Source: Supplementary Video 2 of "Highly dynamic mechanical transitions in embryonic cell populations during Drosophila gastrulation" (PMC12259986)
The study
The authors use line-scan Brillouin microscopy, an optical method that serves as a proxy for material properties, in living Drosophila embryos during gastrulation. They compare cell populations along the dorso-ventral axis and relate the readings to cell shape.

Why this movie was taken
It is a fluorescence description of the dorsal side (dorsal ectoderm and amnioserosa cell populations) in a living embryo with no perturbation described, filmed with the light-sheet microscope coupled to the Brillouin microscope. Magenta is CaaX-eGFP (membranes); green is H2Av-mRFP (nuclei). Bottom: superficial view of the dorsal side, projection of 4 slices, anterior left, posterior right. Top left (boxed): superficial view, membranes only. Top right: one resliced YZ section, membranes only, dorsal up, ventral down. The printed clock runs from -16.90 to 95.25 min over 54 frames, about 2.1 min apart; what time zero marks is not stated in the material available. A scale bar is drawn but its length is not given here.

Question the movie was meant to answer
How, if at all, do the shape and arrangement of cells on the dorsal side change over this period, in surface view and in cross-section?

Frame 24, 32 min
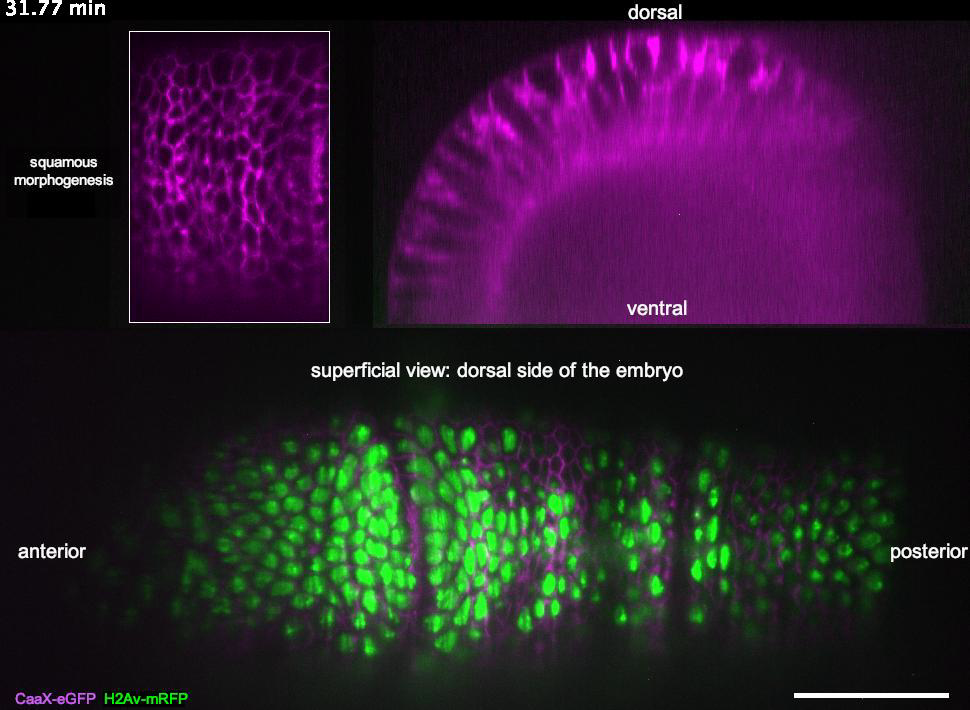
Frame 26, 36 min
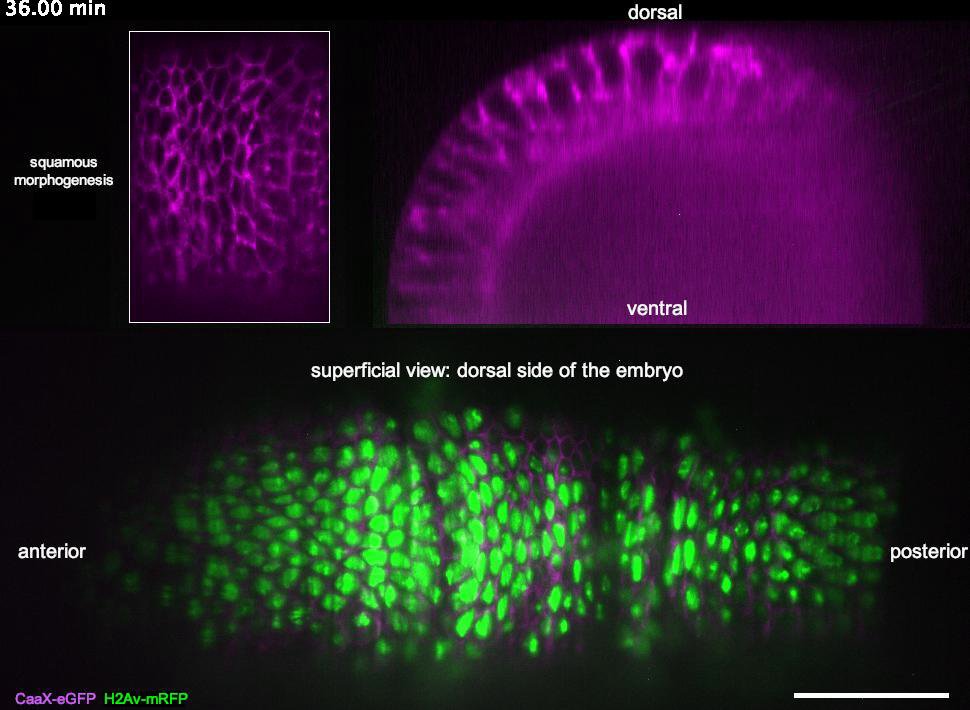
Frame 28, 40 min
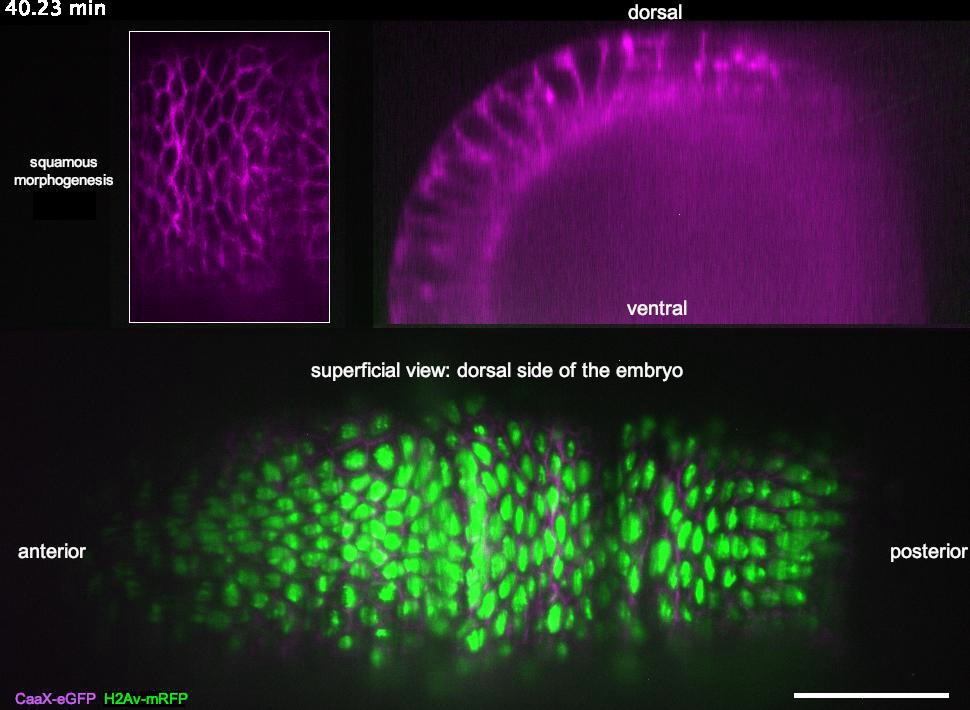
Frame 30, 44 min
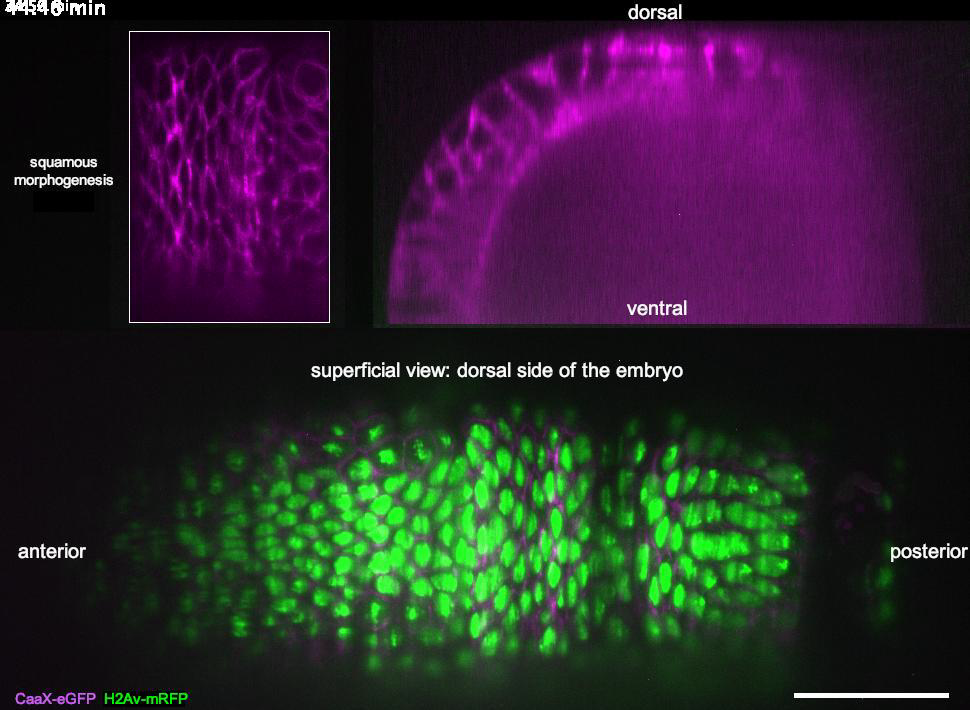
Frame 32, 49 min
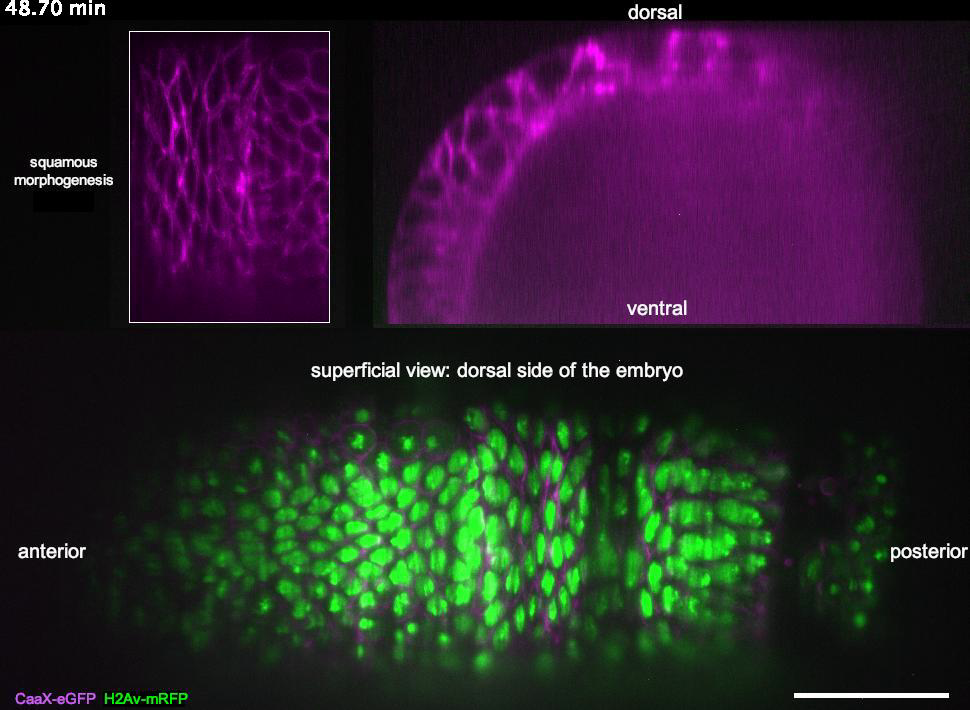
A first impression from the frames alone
Thinning spreads from the midline down the flank until even low lateral tissue is a thin sheet. Seen: thinning is fastest at the midline around 32-40 min, then dorsolateral, and strongest on the lower flank around 49-57 min. By 87-95 min most of the flank is roughly an eighth of its peak height. Established: amnioserosa becomes squamous while dorsal ectoderm is expected to flatten less, and amnioserosa is later displaced around the sides of the extended germband. Inference: either flattening is a travelling, graded response extending into ectoderm, or the fixed plane is gradually filled by amnioserosa pushed sideways, so that the late thin flank is a different tissue from the early columnar flank. The second reading would change how Brillouin values at fixed positions are assigned to populations.

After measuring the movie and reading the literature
Thin dorsal tissue slides down the embryo's flank
In a fixed slice through one fly embryo the side wall appears to thin progressively, mostly because tall side cells slide out of view below while cells from nearer the back stretch, flatten and slide in to replace them, a movement that is already known.

No marker is present and single cells cannot be followed in 3D, so the test that would name the late tissue cannot be run. What follows comes from flow and height in one section of one embryo.

During gastrulation, cells on the fly embryo's back turn from tall columns into flat tiles. The first reader saw thinning apparently spread from the midline down the flank, and asked whether a response travels through the ectoderm or other tissue slides into view.

The thinning is real. The plane is fixed (18 of 19 frames). Mid-flank height falls 7- to 8-fold, to 5-6 um. The claim is too strong in two ways. The lowest flank falls only three-fold and stays cuboidal at 12-14 um, and it reaches half height earlier than the mid-flank, so the thinning is not one travelling wave. A later front, the lower edge of the thin sheet, does move down the flank after about 76 min.

Motion explains much of the pattern. Before frame 8 nothing moves (83 of 83 windows). The embryo then rolls (103 of 103 dorsalward). Then the flank slides ventrally in 182 of 188 usable windows at frames 19-36 and 139 of 168 later. Tissue from four starting positions on the early flank leaves the view in 20 of 20 traces, between 47 and about 72 min. Tissue starting nearer the midline partly stays, and thins as it moves. The late sheet traces close to the midline at frame 26 in 20 of 20 traces, but these share data and lose reliability near the midline. An earlier estimate that placed its origin outside the amnioserosa is withdrawn: the late sheet may well be amnioserosa. The earlier flank tissue, at frame 42, came mostly from further out.

In SV6 the authors' dorsal-ectoderm mask, amnioserosa excluded, thins from 47 to 11 um while extending down the flank; in SV5 the lateral mask slides without thinning. One movie each: ectoderm can thin, and sliding alone need not flatten cells. What drives either was not tested.

The worry about Brillouin values does not apply to the published analysis: masks outline cells at each timepoint, exclude amnioserosa and stop at about 61 min. It would matter only to someone reading fixed positions.

The biology is known. Rauzi 2015 reported lateral cells shifting ventrally while dorsal cells stretch; amnioserosa spreading down each side is stated elsewhere; the source paper shows the thinning, the stretching direction and cell heights. Only the height map by position and the late front in this one embryo are additional.

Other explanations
1. Thinning signal through stationary ectoderm. Against: 182 of 188 windows moving, 20 of 20 exit traces, non-monotonic timing. About 5% as main cause. Real thinning of authors-defined dorsal ectoderm is seen in SV6 (1 movie), so displacement of amnioserosa alone is not a general account.

2. Late thin flank is amnioserosa displaced sideways (first reader's second reading). For: late-sheet origin within about 0-4 cells of midline at frame 26; amnioserosa known to spread down each side; sheet flanks thick dorsal tissue after 80 min. Against it as the cause of the earlier thinning: sliding begins at about frame 18-19, with the germband tip still about 100 px posterior at the surface at 95 min; flank tissue at s=60-180 in frame 42 came from s=225-332 at frame 26, about 70-190 px (5-12 cells) from midline, mostly beyond the authors' three amnioserosa cells per side. Amnioserosa making up much of the late sheet: about 50%, untested. As sole cause of all the thinning: about 10%.

3. Artefact. Roll is real but dorsalward and over before sliding; null frames give 83 of 83 still; plane fixed. Haze inflates peak height and spoils the dorsal region after 80 min, not the thin flank. Under 3%.

4. AP in-flow of already different cells. Measured at the dorsal surface (3 of 3 tracks), unseen on the flank; likely contributes.

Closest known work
Nearest: PMC4846315 (Rauzi 2015; passages read): lateral cells shift about 35 um ventrally as a cohort while dorsal cells stretch along DV, with a continuum of shapes over 4-5 cells. Same movement; it measures surface shape in early gastrulation, not layer height to 95 min.

PMC11234378 (Development 2024; passages read): amnioserosa 'spreads from the dorsal surface down each side of the embryo' as the germband converges, then forms a horseshoe. Same displacement, stated as background.

PMC3817131 (2013; passages read): amnioserosa cells turn from columnar to squamous, citing Pope and Harris 2008 (not opened).

PMC12259986 (source): cell height and ventral stretch for single cells.

Left as new: a height-by-position map and a late thin/cuboidal front in one embryo.

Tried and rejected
Withdrawn: origin of the late sheet at 18-36 um (4-7 cells) from midline, and the argument from it that the sheet lies outside amnioserosa; traces merge in frames 18-25. Withdrawn: that all tall flank tissue is gone by 49 min; exits run from 47 to about 72 min and the lowest-flank tissue partly stays.

Unconstrained boundary finding jumped to the apical edge; replaced by time-linked tracking. Flow search of +/-16 px hit its limit; widened to +/-26. First contours caught labels and dark cells. Surface forward tracks hit a clamp at y=640 and are not used; backward tracks used only to about frame 41 for the firm figure. SV6 mask areas of 1282 and 1636 um2 at frames 16 and 19 fall outside the usual 970-1250 and look like segmentation errors. SV6 did not match this movie frame for frame (best r=0.35 at a wrong time): probably another embryo, not proven.

